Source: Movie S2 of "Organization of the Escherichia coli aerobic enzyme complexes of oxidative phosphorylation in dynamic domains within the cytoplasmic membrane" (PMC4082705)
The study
The authors fused fluorescent proteins to the aerobic oxidative phosphorylation enzyme complexes of Escherichia coli, with each fusion gene placed in the chromosome to avoid overproduction, and imaged these complexes in the cytoplasmic membrane of living cells.

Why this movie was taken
It belongs to a set of live TIRF streams, one strain per movie. From the file number this should be strain BW25113 mcherry-sdhC, in which mCherry is fused to subunit SdhC of complex II (succinate:ubiquinone oxidoreductase); no label in the frames confirms this. Cells were grown in minimal medium at 30°C. The picture is a single greyscale panel with one bright object on black; brightness reports the fluorescent fusion protein. TIRF mainly excites fluorophores close to the coverslip. A separate set of movies in the paper uses a laser bleaching pulse; this set is not described as using one. The file has 9 frames, about 6 distinct. Frame interval and scale are not given, and no clock or scale bar is visible in the frames supplied.

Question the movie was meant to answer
How is the labelled complex distributed in the membrane of a living cell, and does that distribution change or stay the same over time?

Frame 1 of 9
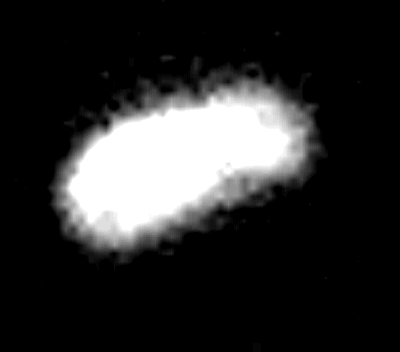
A single rod-shaped *E. coli* cell carries its respiratory chain in the cytoplasmic membrane, and this strain is probably the one whose complex II is tagged with mCherry on SdhC. From other work, SdhC and SdhD anchor the enzyme in the bilayer, while SdhA and SdhB face the cytoplasm, oxidise succinate to fumarate and pass the electrons to ubiquinone. Complex II pumps no protons itself. The ubiquinol carries electrons on to the terminal oxidases, which reduce oxygen and build the proton motive force that ATP synthase uses. The experiment asks whether the enzyme is spread evenly or gathered into patches, and whether those patches move. Either layout could work if quinone diffuses quickly between enzymes.

At the start, the cell holds abundant mCherry-SdhC at chromosomal expression level, with strong signal along nearly the whole membrane facing the coverslip. The signal weakens unevenly near both poles and along one flank, where a shallow notch interrupts it. This probably reflects local differences in complex density or the membrane curving out of the TIRF field; an early division site is possible but unsupported by a matching notch opposite. Because the display is saturated across the cell body, patches there could be hidden, so an even distribution cannot be concluded.

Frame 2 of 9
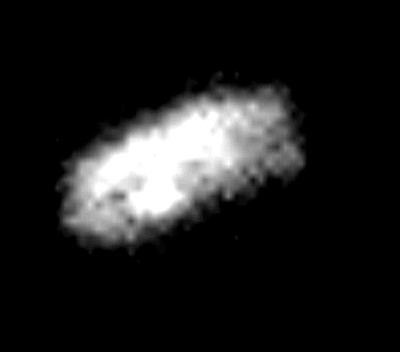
The cell's mCherry-SdhC signal has dropped by at least a third, most likely because the illumination is bleaching mCherry rather than because the cell is losing complex II. Membrane enzymes of this kind are normally stable and diluted mainly by growth. The cell keeps its place and orientation. Its labelled footprint shrinks by about a quarter, probably because the dim rim has fallen below the display floor rather than because the cell itself shrank, although a small focus shift could contribute.

With less saturation, the membrane shows an uneven layout: labelled complex II is strongest along one flank and across the middle, with a bright extension to the opposite flank, while both polar regions are weaker and mottled. The central pattern fits patches of higher enzyme density, but the dim poles could simply be membrane curving away from the coverslip. The finest speckle may be noise.

The patches were probably hidden by saturation before, so this interval cannot show whether they formed or moved. The flank that carried the notch remains weak, but no matching constriction appears, so division still lacks support.

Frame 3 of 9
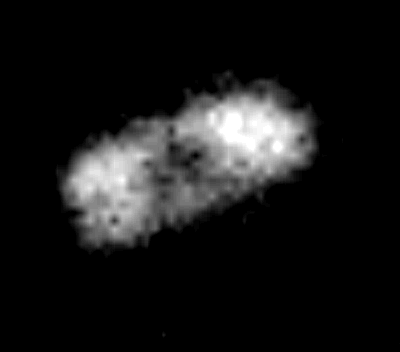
Labelled complex II has probably redistributed within the membrane, as the pattern from the previous frame is now nearly reversed. The mid-cell stretch that held the strongest mCherry-SdhC signal has lost about half of it and is dim and mottled. One polar region has brightened by about half and carries a few especially bright patches; the other has stayed about level and stands out mainly because mid-cell faded. Bleaching could account for the central loss but not for the gain at one pole, and uniform display rescaling cannot raise one region while halving another. Enzyme patches diffusing laterally in the bilayer fit this, although a change in how the cell sits in the TIRF field could contribute, since a gain at only one end is also what a slight tilt would give.

The outline stays nearly constant, which allows only a small movement of the cell. At the pole that brightened, membrane curvature alone cannot explain the earlier dimness. The pale mid-cell band has no matching inward pinch on both flanks, so division remains unsupported. Without a frame interval, the speed cannot be judged, and individual patches cannot be tracked between these two frames.

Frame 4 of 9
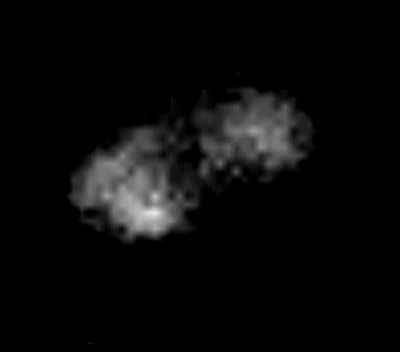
Labelled complex II probably keeps shifting within the membrane while mCherry continues to bleach. Most of the cell has dimmed, and the polar half that held the brightest patches has lost them. The other half now carries the strongest patch, along its flank toward mid-cell, where signal was only moderate before. A local gain during an overall loss cannot come from bleaching or uniform display rescaling, so lateral diffusion of enzyme-rich patches is the better fit. Noise or a slight tilt in the TIRF field could still contribute, and no patch can be followed from one half to the other.

Mid-cell remains depleted for a second frame and now nearly separates the two halves. The missing flank there is probably membrane whose signal has fallen below the display threshold, not a change in cell shape. A septum remains possible but unproven, because this region held strong, continuous signal two frames ago.

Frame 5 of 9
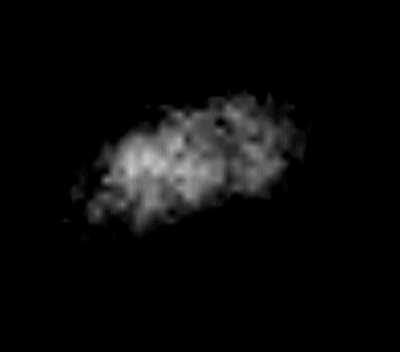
Labelled complex II occupies the mid-cell membrane again, which fits a mobile enzyme whose patches keep rearranging in the bilayer. The mid-cell region has about doubled its mCherry-SdhC signal, which now reaches from flank to flank and joins the two halves. Over the same interval, the strongest flank patch has disappeared, the brightest region lies nearer the opposite flank of that half, and both polar ends have faded.

The cell as a whole has stopped dimming here: its total signal is slightly higher, by about 8%. Bleaching alone cannot do that, and neither can complexes that only change places within the membrane being imaged. Unbleached complexes may have diffused in from membrane farther from the coverslip, which TIRF excites weakly, but more of the mid-cell membrane could also have come closer to the glass, or some mCherry could have returned from a reversible dark state. The display floor, which hides dim spread-out signal, could also produce so small a rise. Diffusion from neighbouring membrane therefore probably explains part of the mid-cell gain, but not securely all of it. A simple end-to-end tilt would brighten one pole as it dimmed the other, but rocking about the long axis, slight bending or focus change remain possible. No patch can be traced along a path.

The septum left open in the last note now looks unlikely, since the gap was transient and the flank there is continuous again.

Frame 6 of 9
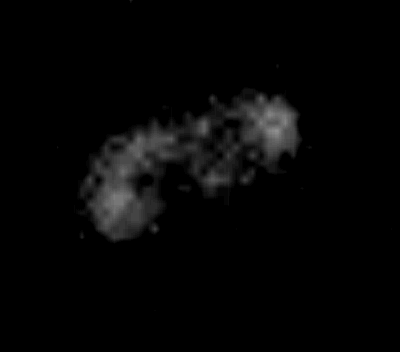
Labelled complex II is again strongest toward the cell ends, which fits a membrane distribution that keeps rearranging rather than settling. The patches that held the most mCherry-SdhC in one half and across mid-cell have faded into sparse mottling, while both polar regions, faint in the last frame, have gained signal; one pole is now the brightest part of the cell. Bleaching explains the overall dimming but not these gains, so unbleached complexes have probably diffused toward the poles.

A simple end-to-end tilt would not brighten both poles together, although a focus change or slight bending of the cell relative to the coverslip could. The return to a pole-rich layout resembling frame 3 argues against steady one-way transport. The gap along one flank is probably signal below the display threshold, since that membrane was labelled one frame earlier, so it is not evidence of constriction. The patches change too much between frames to follow individually.

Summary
Complex II sits in the cytoplasmic membrane of *E. coli*, oxidising succinate and passing electrons to ubiquinone. From other work, mobile quinol then carries them to the terminal oxidases, which build the proton motive force. This movie shows only where the enzyme is, not its activity. With no clock, times are frame numbers.

In frame 1, the cell's mCherry-SdhC signal was strong, but saturation hid its layout. By frame 2 the signal had dropped by at least a third, probably through bleaching, and labelled complex II appeared uneven, strongest across mid-cell and along one flank. In frame 3 mid-cell had lost about half its signal, one pole had brightened by about half and the other stayed level. In frame 4 the total fell by about 60%, mid-cell was nearly empty and one flank patch dominated. In frame 5 mid-cell about doubled as the polar ends faded, while the total rose slightly. In frame 6 the total nearly halved, yet both polar caps gained. In frame 7 little remained except a patch beside mid-cell and fainter signal toward one pole; by frames 8 and 9 the cell was almost dark, and a speck outside it was as bright as what was left. The cell kept roughly its position, with no persistent constriction. Lateral diffusion of enzyme-rich patches probably drove the redistribution, as bleaching cannot produce local gains.

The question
The movie answers partly. Labelled complex II appears unevenly distributed, in patches and broader zones, and that pattern changes. Frame 1 cannot show this because it is saturated. The best evidence is a gain in one place while the cell as a whole dimmed: at one pole between frames 2 and 3, in one flank patch between frames 3 and 4, and at the polar caps between frames 5 and 6. These gains are larger than the fine speckle would produce. The mid-cell gain between frames 4 and 5 is large but less clear-cut, because total signal rose by about 8%. Together they argue against a fixed arrangement and favour mobile enzyme. The authors describe the streams of all four complexes as dynamic clusters and, in a separate bleaching series, report that all diffuse rapidly into bleached areas. The movie itself does not establish mechanism or speed: there is no frame interval, no patch can be followed along a path, and focus change, rocking or tilt could contribute. Frames 7 to 9 are too dim to add evidence. It is also one cell, whose strain is inferred.

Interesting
First, signal-rich zones alternated between mid-cell (frames 2 and 5) and the polar regions (frames 3 and 6). This could be chance rearrangement of a limited number of patches or, less likely, a recurring process. In other work, cytochrome *bd* domains in this membrane hold about 75 complexes and diffuse at about 0.05 µm² per second (PMC4276291). If complex II domains move similarly, which is a guess, crossing about 1 µm from mid-cell toward a pole would take roughly 5 to 10 seconds; a much shorter frame interval would point to rocking or focus instead. Confidence is low with so few frames. Longer timed streams, autocorrelation and fixed-cell controls would separate these.

Second, neighbouring membrane often brightened or dimmed together over broad zones, as at the pole in frame 6. Patches might share a membrane domain, or that membrane might lie closer to the coverslip. Confidence is low to moderate. Imaging mCherry-SdhC alongside an evenly spread membrane marker, and a second respiratory complex, would test both.

Third, one flank near mid-cell was weak in frames 1, 2, 4 and 6, though at slightly different places, and filled in frame 5. Slight cell curvature could lift that membrane from the coverslip; early division seems unlikely. Confidence is low. A membrane dye with FtsZ labelling would tell.

